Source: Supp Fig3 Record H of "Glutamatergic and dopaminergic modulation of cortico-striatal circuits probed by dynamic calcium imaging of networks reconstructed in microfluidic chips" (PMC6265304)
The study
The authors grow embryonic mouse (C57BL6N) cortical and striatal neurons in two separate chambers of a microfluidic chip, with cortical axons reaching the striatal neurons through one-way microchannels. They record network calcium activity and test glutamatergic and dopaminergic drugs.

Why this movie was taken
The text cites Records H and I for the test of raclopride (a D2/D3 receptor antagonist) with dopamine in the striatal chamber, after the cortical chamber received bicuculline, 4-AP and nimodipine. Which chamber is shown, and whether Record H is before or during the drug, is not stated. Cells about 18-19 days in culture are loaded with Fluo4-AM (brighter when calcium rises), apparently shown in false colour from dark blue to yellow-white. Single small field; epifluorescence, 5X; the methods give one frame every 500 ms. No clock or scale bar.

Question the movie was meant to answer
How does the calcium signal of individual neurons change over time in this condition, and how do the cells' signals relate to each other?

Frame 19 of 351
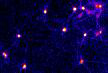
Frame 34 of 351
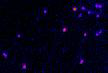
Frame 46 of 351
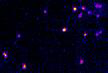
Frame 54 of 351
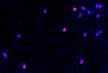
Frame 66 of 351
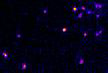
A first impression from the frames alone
Burst length depends on the pause before it, while ignition and recruitment do not. Seen: early re-ignitions after pauses of 7.5, 5.5 and 6 s give brief bursts (haze half-height about 2.9 s and 2.4 s in the first two, against 3.1-3.6 s in the second to sixth bursts), yet every visible neuron joins. Notes: haze duration ranks with the preceding interval (0.7 over 18 intervals) but not with the following one, and a brief burst is followed by an ordinary 8-9.5 s pause. Established: a backward-only correlation is what models with stochastic ignition and a resource-depletion stop predict. Inference: partly recovered synapses can start a burst but run out sooner. Periodic external pacing would not predict this, although cortical volleys that carry the same rule could pass it on.

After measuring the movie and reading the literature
Longer silent pauses precede longer network bursts
In one culture of striatal neurons fed by cortical axons, shared calcium bursts lasted longer after longer quiet pauses, while a burst's length did not significantly predict the pause that followed; cortical cultures are already known to follow this rule.

What cannot be tested here comes first: the movie shows one chamber, false colour and 0.5 s frames, with no manipulation, so the cause of the rule and where it arises are inferred. Record A, with both chambers, could not be opened.

What is seen: the striatal field in Record H flashes as one network every 5.5 to 10 s. In 18 bursts, half-height duration in the diffuse neuropil signal ranks with the preceding silent pause at 0.94, and with the following pause at -0.30, not significant. The median cell trace gives 0.86 and -0.40, and the difference is well clear of zero (95% 0.80-1.56). The backward value is positive in 16 of 17 cell spots, p<0.05 in 12, and above the forward value in 17 of 17, though spots share the same bursts. It holds for pauses above 5 s (0.84) and after removing the slow dimming.

Against this, the size depends on the definition of burst end: about 0.4-0.6 in haze at 75% height, 0.48 in one whole-field version. In the three early bursts 17, 14 and 17 of 17 spots clearly rise, so full recruitment is shown in two of three; amplitude stays unsettled because the colours saturate.

Leftover calcium does not explain it: identical bursts summed at the true onsets all measure about 3.16 s, against 2.1-3.7 s in the movie. Onset error or clocked burst ends would give the opposite sign (inference).

The rule repeats clearly in 2 of 5 other movies: Record B (0.77-0.80, N=20; all 28 cells positive) and, on seven bursts, Record G. Records F and I are not significant as recorded; F reaches 0.80 only after dropping a burst with a flash, and there the backward-forward difference is not established. D was not testable.

The supplement places Record H in the striatal chamber before dopamine. All four figures and the text give frequency and synchrony, not burst length. Unconnected striatal cells do not oscillate and cortex imposes its rhythm.

The best reading is that a recoverable resource runs down during a burst, so rest sets length. A 2011 cortical-culture report states exactly this rule and explains it by depression and adaptation. With cortex driving striatum here, a relayed cortical rule is likeliest. Depletion versus adaptation, and any share of the corticostriatal synapse, stay open. A real but largely expected result; only the setting is new.

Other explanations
1. Baseline artefact from leftover calcium (about 3%): identical bursts summed at the true onsets all give 3.15-3.18 s, against 2.1-3.7 s measured; with the lowest local baseline rho is still 0.92.
2. Slow decline of haze (about 2%): removing burst order leaves 0.94-0.95 in haze, 0.87 in cells.
3. Clocked burst ends with jittered starts, or onset error (about 2%): would make the backward relation negative (inference).
4. Recovery of the corticostriatal synapse or striatal cells, with constant cortical volleys (about 15%): not excluded, one chamber shown.
5. Slow adaptation (K+ or pump current) instead of vesicle depletion: same statistics, not separable, so 'partly recovered synapses' is untested.
6. Strictly periodic pacing: pauses vary (CV 0.27-0.31); disfavoured.

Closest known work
PMC3240185 (opened; Weihberger et al. 2011, abstract): rat cortical cultures on electrode arrays; 'The duration of intervals that preceded network bursts best predicted the length of the following network burst'; evoked responses lengthen and saturate with prior inactivity; response modulation persists without inhibition; explained by depression and adaptation. Same: rule and explanation. What is left as new: only the setting, calcium in a cortex-driven striatal chamber.
PMC3795681 (passages): cortical cultures in bicuculline; near-constant burst durations, later bursts in a series weaker through fatigue; centred on intervals.
PMC7900541 (passages): Up/Down durations correlate positively or negatively by condition; not culture.
PMC6762295 (Tabak 2001, could not be opened): depression model, known only as cited in a check.
PMC4635428 (abstract in search only): tadpole swimming episodes shorter after short rests, via Na+ pump.

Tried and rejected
Automatic onsets on the colour-inverted trace missed bursts in H and I and gave weak or zero values (0.52 H, -0.15 I, 0.00 G); replaced by onsets read from the plots and refined to the steepest rise, a choice made after seeing that failure. Synthetic identical bursts: no half-height bias. Serial correlation of pauses as a cause: none significant in the 5 movies. Opening Record A: refused. 'Amplitude unaffected': not settled.

